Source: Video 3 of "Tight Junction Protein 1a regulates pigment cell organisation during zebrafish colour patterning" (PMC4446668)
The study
The authors study sbr, a zebrafish mutant line with stop codons in the gene for Tight Junction Protein 1a (Tjp1a, also called ZO-1a), mainly to learn what this protein does in pigment cells. Zebrafish also have a closely related gene, tjp1b.

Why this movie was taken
It belongs to a side experiment asking whether Tjp1b matters when Tjp1a is defective. It shows an sbr embryo at 50 hours post fertilisation, injected with a morpholino (an antisense oligonucleotide that lowers expression of a chosen gene) against tjp1b; the methods give 3 ng. The sbr allele is not stated. Comparison movies show an uninjected wild type embryo (Video 1) and a wild type embryo with the same morpholino (Video 2). Single panel, grey-scale transmitted light, side view of part of the body; no fluorescent marker is mentioned. 20 frames; frame interval and scale are not given, and no clock, label or scale bar is printed.

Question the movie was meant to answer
What is the state of blood circulation in this embryo, compared with the two wild type embryos?

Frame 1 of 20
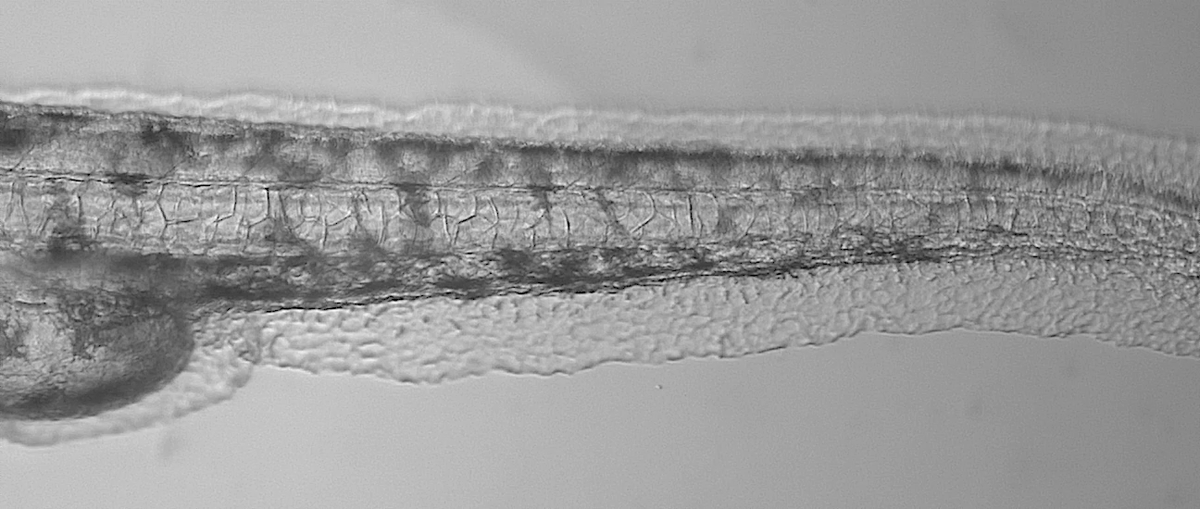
The embryo's trunk and tail lie in side view. Large vacuolated cells fill the notochord, their walls visible as angular partitions; the neural tube lies above it, yolk below at the anterior end, and thin fin fold along both edges. In a normal embryo of this age, the heart drives blood tailward through the dorsal aorta beneath the notochord. It returns through the caudal and posterior cardinal veins, while intersegmental vessels serve the myotomes. Moving red cells would reveal that flow without any label.

Tjp1 proteins are scaffolds that link junctional membrane proteins to actin. With Tjp1a defective and Tjp1b knocked down, the experiment asks whether the paralogues cover for each other in a way circulation depends on, whether through heart, endothelium or general embryonic health.

The body axis has formed and the notochord has vacuolated, so early patterning largely succeeded. Melanophores have darkened the dorsal midline and the band over the axial vessels, partly hiding the lumens. The ventral fin fold epidermis looks pebbly, with an uneven margin, perhaps from rounded or poorly cohesive cells, though transmitted-light contrast exaggerates relief. I cannot pick out a distinct file of blood cells, but one still frame cannot show whether blood is moving; displacement between frames must decide that.

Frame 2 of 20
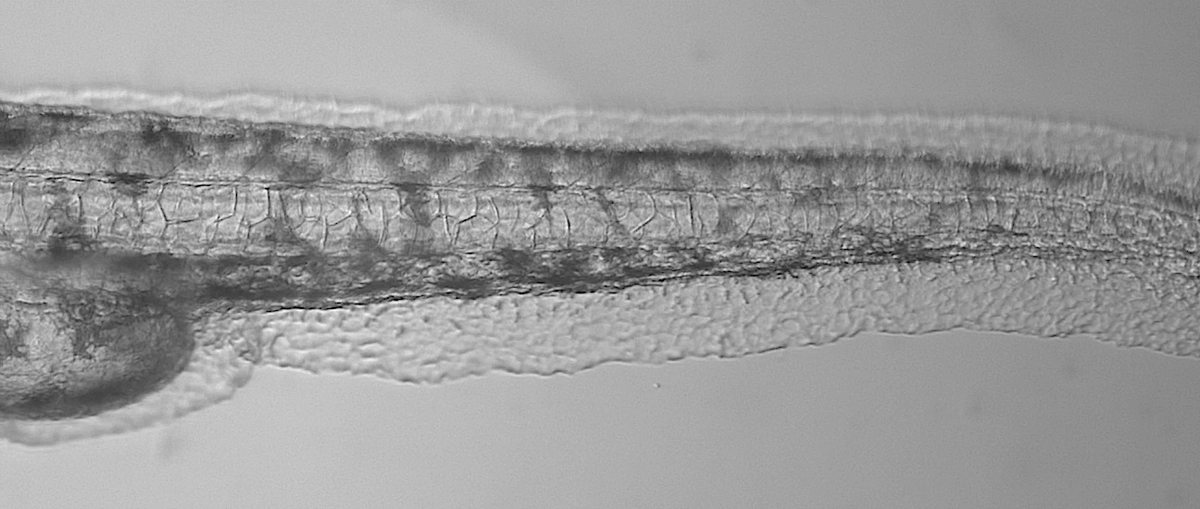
I can see no blood cells moving through the trunk or tail over this interval. Beneath the notochord, where the dorsal aorta and the veins run, the grainy texture between the melanophores keeps the same pattern in both frames. Passing red cells would normally reshuffle that texture from one frame to the next, and a strong pulse can also nudge the surrounding tissue. Here the notochord cell walls, melanophores and yolk margin all hold their places.

This is a first hint that flow is absent or very weak, but one step cannot settle it. The frame interval is unknown, pigment covers much of the axial vessels, and a slow trickle or a plasma stream with few red cells could go unseen. Even if flow is absent, the heart lies outside the view, so weak pumping, poorly opened vessels and a shortage of red cells remain possible causes.

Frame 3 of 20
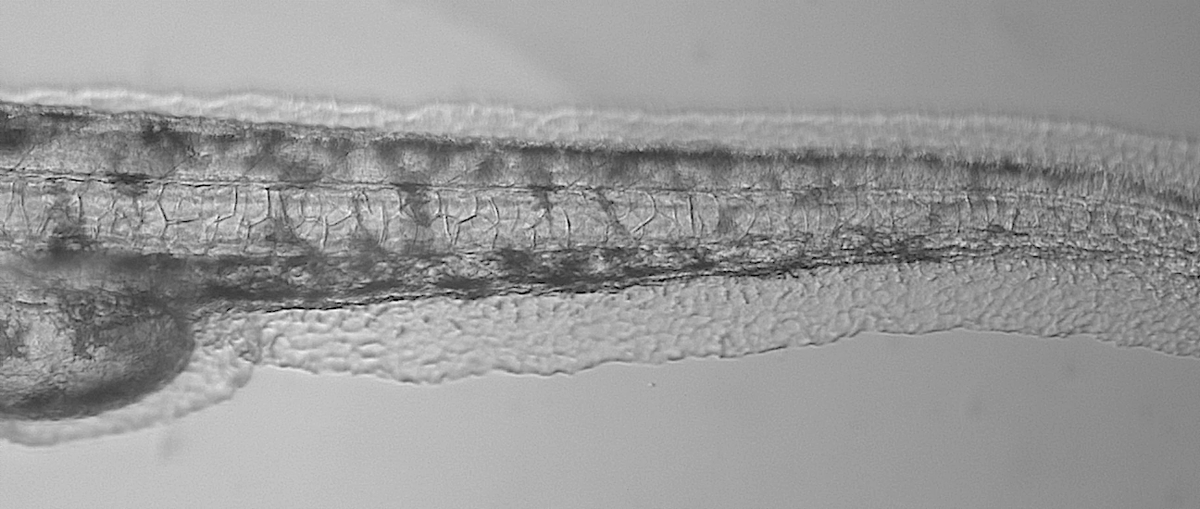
Blood flow still does not show itself: over a second interval no red cells visibly pass through the trunk or tail. Just behind the yolk, where the aorta and veins run between notochord and ventral fin fold, the small rounded profiles among the melanophores keep their shapes and neighbours. Moving blood cells should have replaced one another there. These profiles could be stationary blood cells, vessel-wall cells or the blood-forming tissue around the caudal vein; without a marker I cannot tell which.

A loose particle in the medium shifts slightly while the embryo stays in place, so time did pass and the stillness is not just a repeated frame. The tissue beside the vessels and the yolk margin show no pulse-like displacement either. That strengthens the case for absent or very weak flow, but does not separate a failing heart from blocked vessels or too few red cells.

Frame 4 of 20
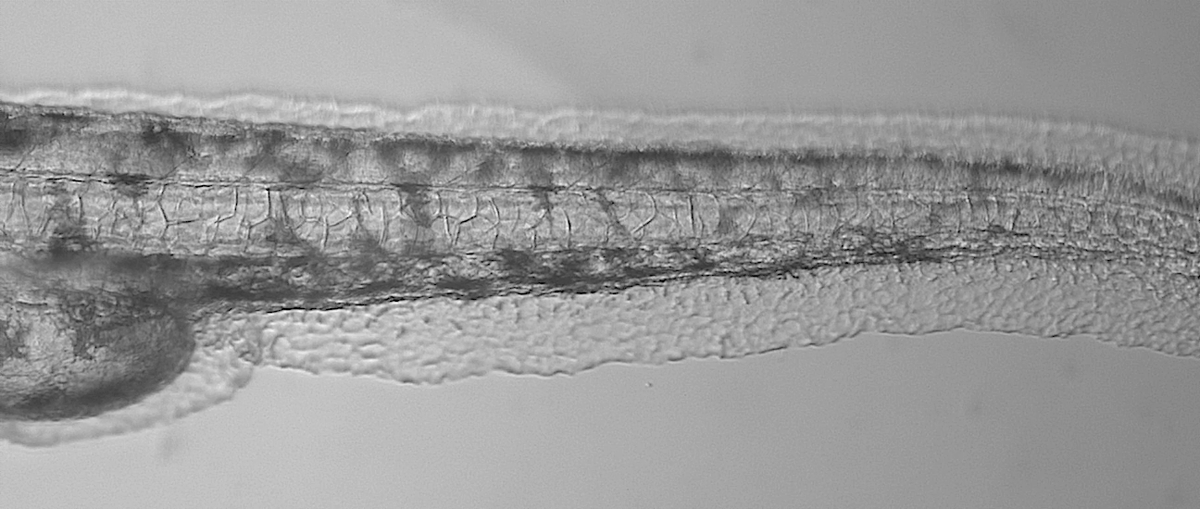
The trunk and tail again show no sign of circulating blood. Where the axial vessels run past the back of the yolk, the texture between the notochord and yolk stays the same, and so do the rounded profiles just behind it among the melanophores. Blood bound for the tail, or returning from it, has to pass through this stretch. Its stillness therefore hints that flow is missing upstream as well, not only in the thin caudal vessels, although pigment and thick tissue make small movements hard to see here.

The body muscle does not twitch either. The embryo is probably anaesthetised for filming, which at usual doses quiets skeletal muscle while the heart keeps beating, so the lack of twitching does not itself explain absent flow. The particle in the medium drifts slightly again, so time is still passing.

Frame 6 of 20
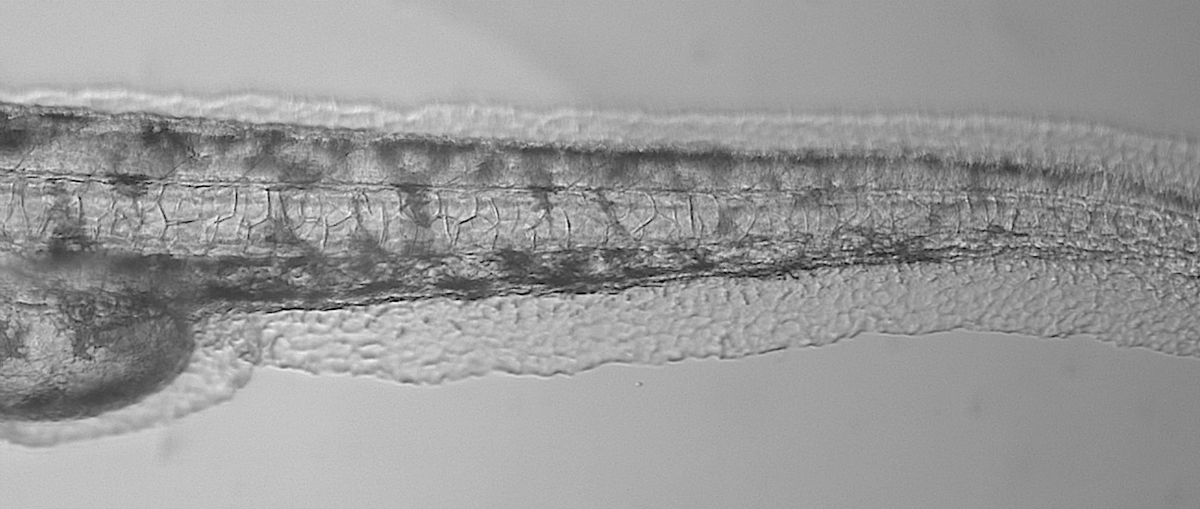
The trunk and tail vessels still carry no visible blood. In the pale gaps between melanophores beneath the notochord, where the aorta and veins run, the small rounded profiles keep the same arrangement through this longer interval. Even slowly creeping red cells should have begun to add up to a visible shift, so the stillness argues against a slow trickle of cells as well as brisk flow. Plasma moving without cells, or flow hidden behind pigment, remains possible.

The tissue around the vessels does not look as though it is dying: the notochord cells keep their sharp walls and the tissue stays translucent. That fits what is known from other zebrafish mutants with silent hearts, which live for several days without circulation because oxygen diffuses in through the skin. Missing flow here therefore need not mean a dead embryo, though this view cannot show whether the heart beats.

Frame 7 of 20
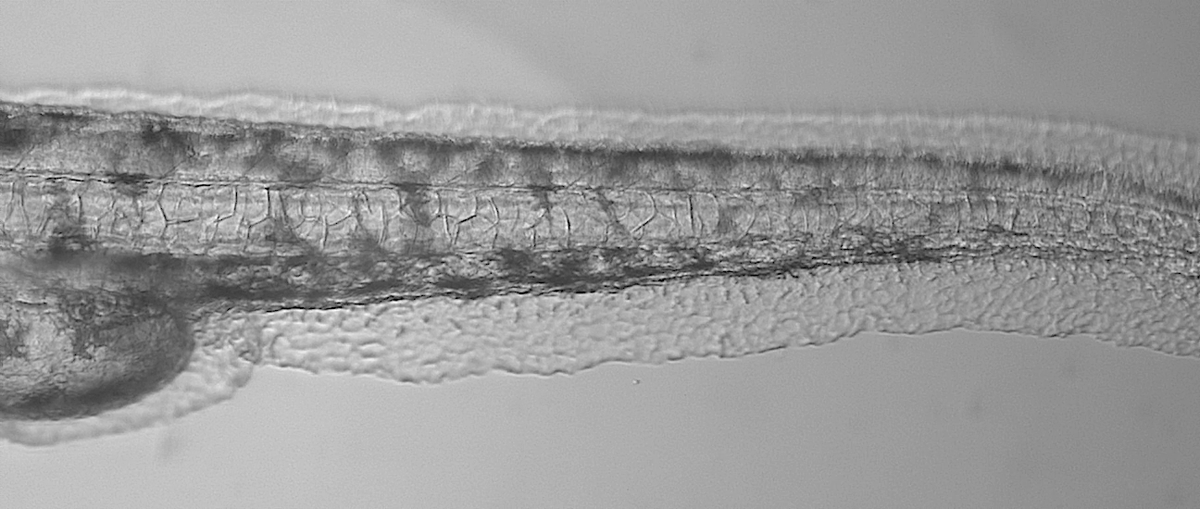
The trunk and front of the tail still carry no visible blood. Just behind the yolk, a ring-like profile beneath the notochord and the small bright profiles around it keep the same shapes and spacing, so these cells are stationary or part of fixed tissue rather than passing in a stream.

The repeated stillness also bears on a weaker kind of motion. In some zebrafish embryos with poorly pumping hearts or blocked vessels, each beat rocks the blood cells to and fro without net progress. Frames taken at the same phase of the beat could miss that rocking, but would be unlikely to do so at every step. Between these two frames the whole body shifts together by little more than a hundredth of the notochord's depth, and the vessel region does not move against its neighbours, so there is no local rocking. Either no effective pulse reaches this stretch, because the heart outside the view is weak or the path is closed, or the vessels hold too few cells to reveal one.

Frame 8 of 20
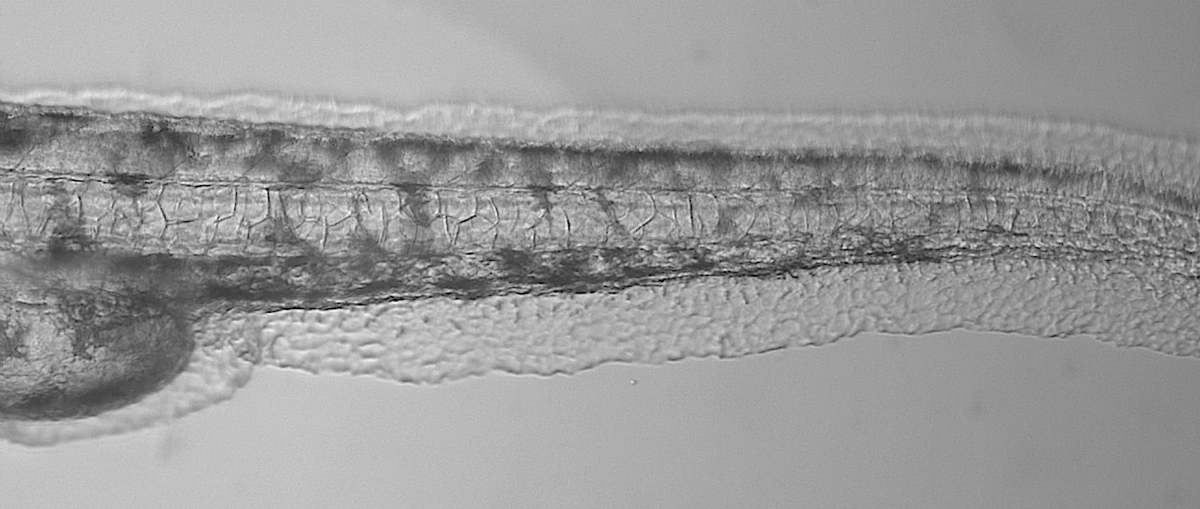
The embryo still moves no visible blood, and this interval adds the view across the notochord, where pigment is sparse. Intersegmental vessels climb from the aorta over this clear tissue, and by about two days in normal embryos many of them carry red cells in single file. Here no cell appears or shifts between the notochord partitions, and the ring-like profile and its neighbours below keep their places. Pigment hiding the axial vessels is therefore a weaker explanation for the lack of visible flow, although some intersegmental vessels may not be open yet and I cannot trace their walls.

Even if flow is truly absent, this embryo alone cannot assign the cause to losing both Tjp1 proteins. The morpholino-injected wild type tests whether the morpholino alone stops flow; an uninjected sbr embryo would be needed to test the mutation alone.

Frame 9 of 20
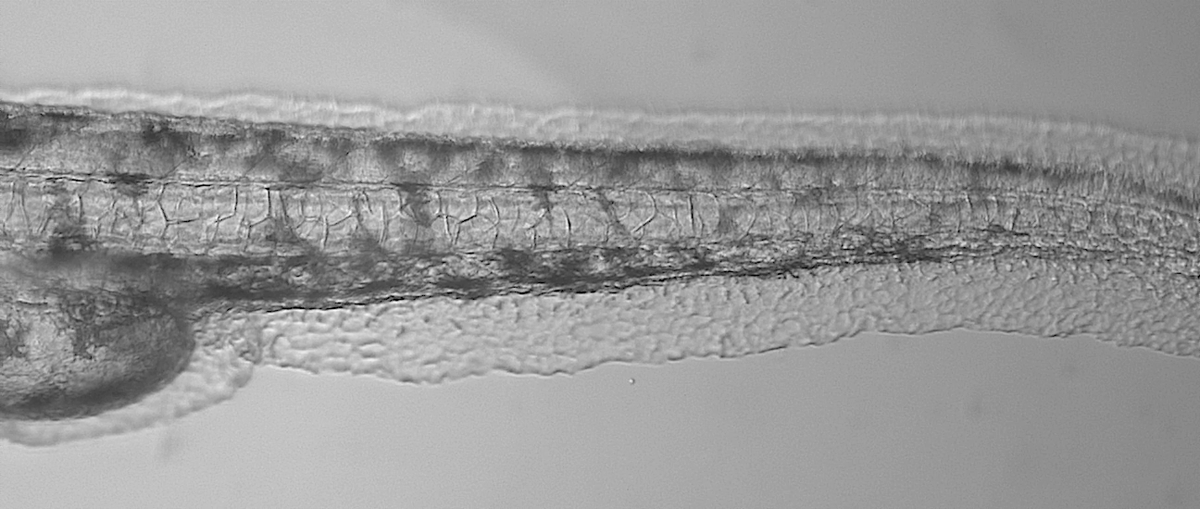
The trunk and front of the tail again pass no visible blood: the ring-like profile, its bright neighbours and the pale gaps between melanophores beneath the notochord are unchanged, and nothing crosses the clear notochord region above.

The ventral fin fold is equally still. Its epidermal bumps and ragged margin keep their outlines, and no cell rounds up further or detaches. Because Tjp1 proteins help anchor epithelial junctions to actin, I had raised poor cohesion as a reason for the pebbly surface. The skin is at least not visibly shedding over these frames, which weakens the idea of active breakdown but leaves room for a milder or older defect. It also gives no sign of a skin collapse that would make absent flow merely part of an embryo falling apart.

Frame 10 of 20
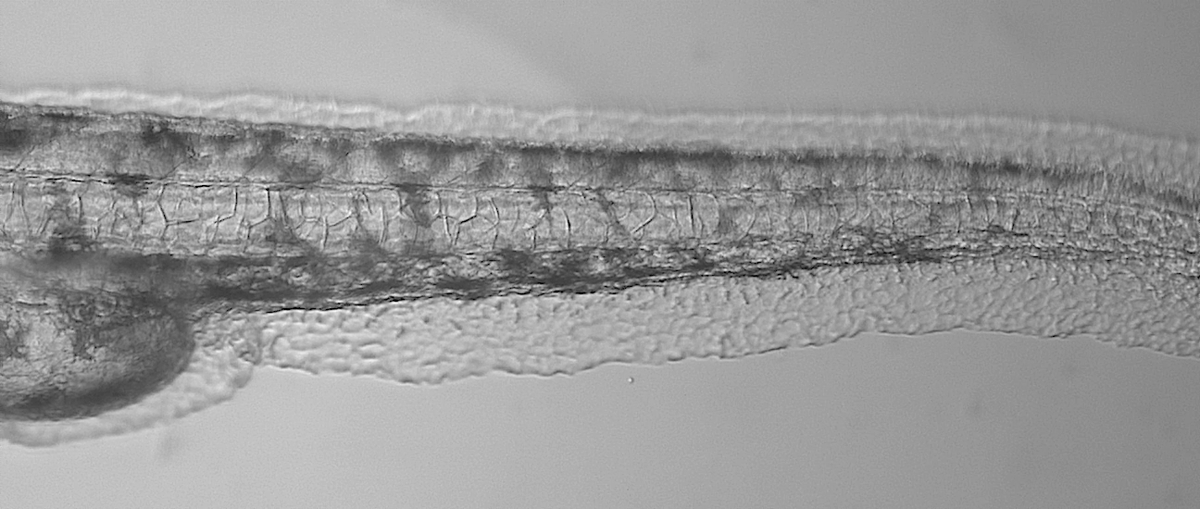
The embryo still shows no moving blood. Beneath the notochord, the ring-like profile and its bright neighbours match the previous frame, and no cell crosses the clear notochord region.

A fold crosses the ventral fin fold just behind the yolk and is probably the forming vent. The vessels behind it are then the caudal artery and the caudal vein plexus, and the ring-like profile lies near the front of the tail. In normal embryos of this age, the tissue around that plexus houses settling blood stem cells and macrophages. Stationary rounded cells there would therefore not by themselves mean stalled blood. The stronger evidence is that no cells stream past them, in a stretch that normally carries blood both out to the tail tip and back. The cause upstream remains out of view.

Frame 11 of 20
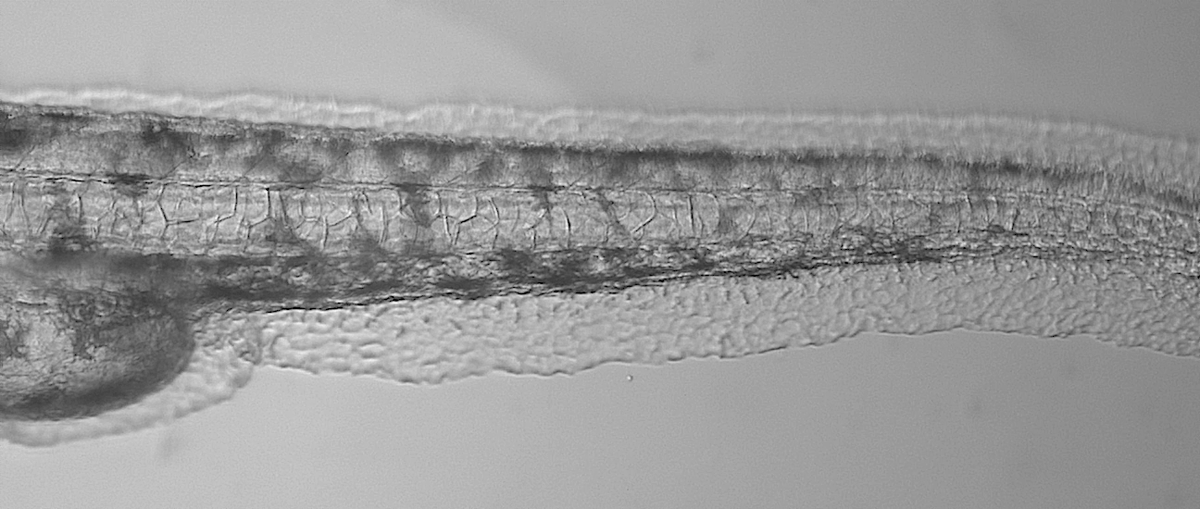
The embryo still moves no visible blood. The ring-like profile near the front of the tail, the small bright cells around it and the texture just above the dark ventral border all keep their places, and no cell crosses the notochord region. The particle in the medium has shifted slightly again, so time has passed.

The stillness does not tell us whether circulation never began or began and then stopped. In zebrafish whose hearts never pump, primitive red cells tend to stay near where they formed, around the axial vein and behind the vent. Where flow starts and later fails, cells can be stranded in the vessels they had reached. I see no clear file of stranded cells in the intersegmental region and no obvious packed pool under the notochord, but the melanophores could hide one. Both histories therefore remain possible, as does a shortage of red cells.

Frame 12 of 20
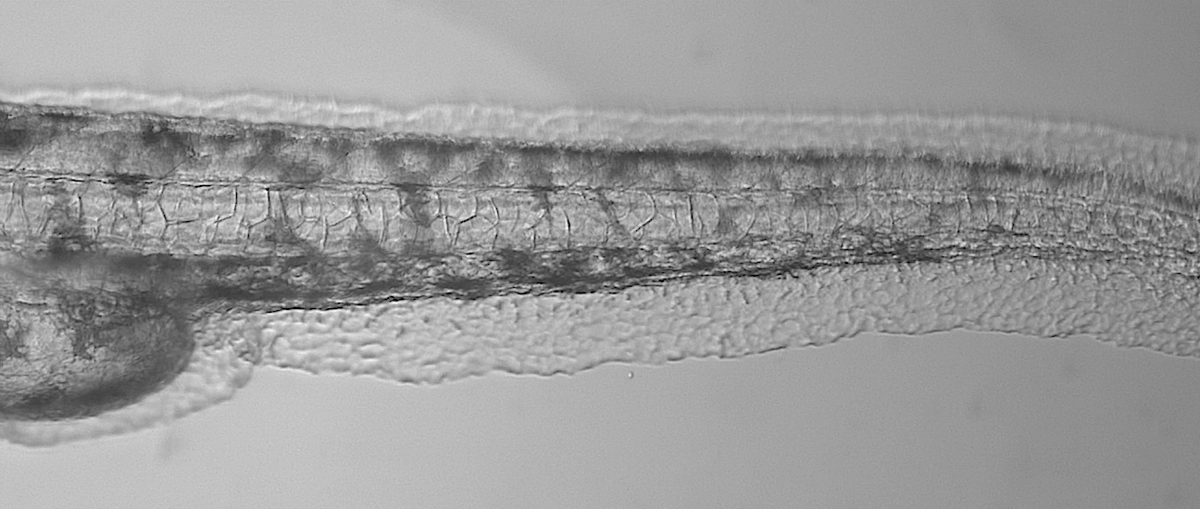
The embryo still moves no visible blood, and the anterior part of the view, where tail-bound blood should arrive first, is as quiet as the rest. Between the notochord and the yolk, the mottled tissue holding the aorta, cardinal vein, gut and kidney ducts keeps its pattern, with no cells replacing one another.

Above the notochord, fine oblique lines slope up and back across the neural tube level. They are probably the boundaries between muscle segments, and intersegmental vessels normally climb alongside such boundaries toward the dorsal surface. No cell advances along them, which extends the lack of visible flow to the dorsal side of the body. Vessels here can form without flow: in other zebrafish lacking a heartbeat, intersegmental sprouts still grow out. Missing red cell traffic therefore does not tell us that these vessels failed to form.

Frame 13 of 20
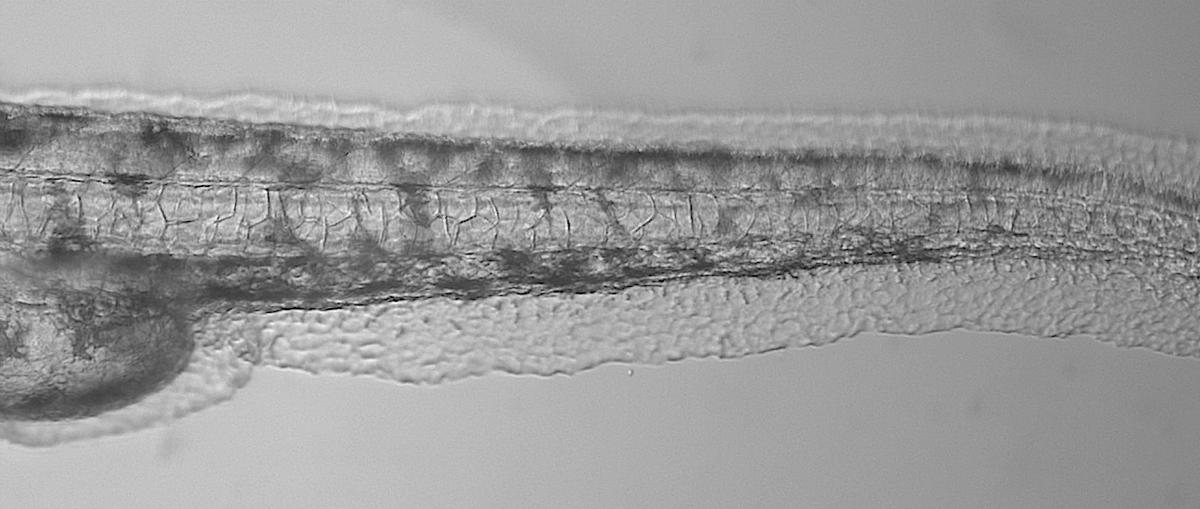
The embryo still moves no visible blood. In the close stretch where the yolk ends and the axial vessels continue toward the tail, the rounded profiles, the melanophore edges and the curled texture on the upper yolk surface all keep their places, and nothing passes along the oblique segment boundaries.

The yolk itself adds a clue about general health. Its rear end, just in front of the probable vent, is blunt and rounded, whereas in the wild type embryos of this study it tapers toward the vent; the difference lies in the shape of the end rather than in a clearly thicker yolk. That may reflect delayed or disturbed growth of this embryo. Fluid swelling often accompanies failed circulation in other zebrafish, but this end looks granular and pigmented rather than clear, so I see no convincing oedema here. The heart region, where swelling usually shows first, is out of view, so the blunt shape cannot tell us whether the heart has failed.

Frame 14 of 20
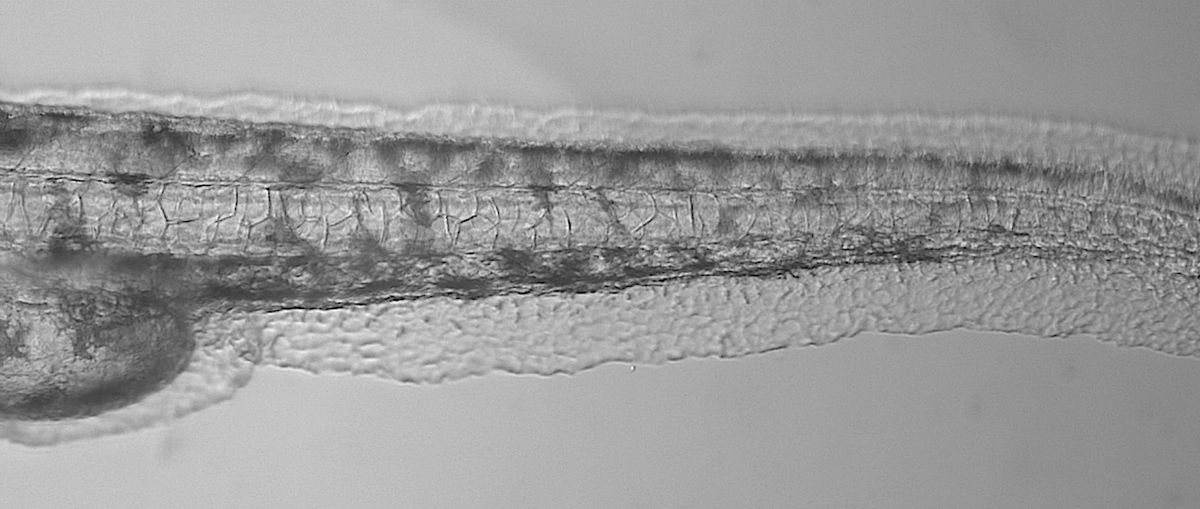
The embryo still moves no visible blood. Near the front of the tail, the ring-like profile and the cluster of small bright cells between the melanophores keep their shapes and spacing, and nothing crosses the notochord or follows the segment boundaries above it. The particle in the medium has drifted slightly, so time has passed.

One way losing Tjp1 function could act is on the vessels themselves. Endothelial cells need junctions tied to actin to join sprouts and hold an open, sealed tube, and mouse embryos without ZO-1 die at mid-gestation with defective yolk sac vessels. A leaky vessel might spill red cells into the tissue, but I see no obvious pool of escaped cells in the clear notochord region or the ventral fin fold. That gives no support to major bleeding here, although it leaves vessels that never opened, or a weak heart, equally possible.

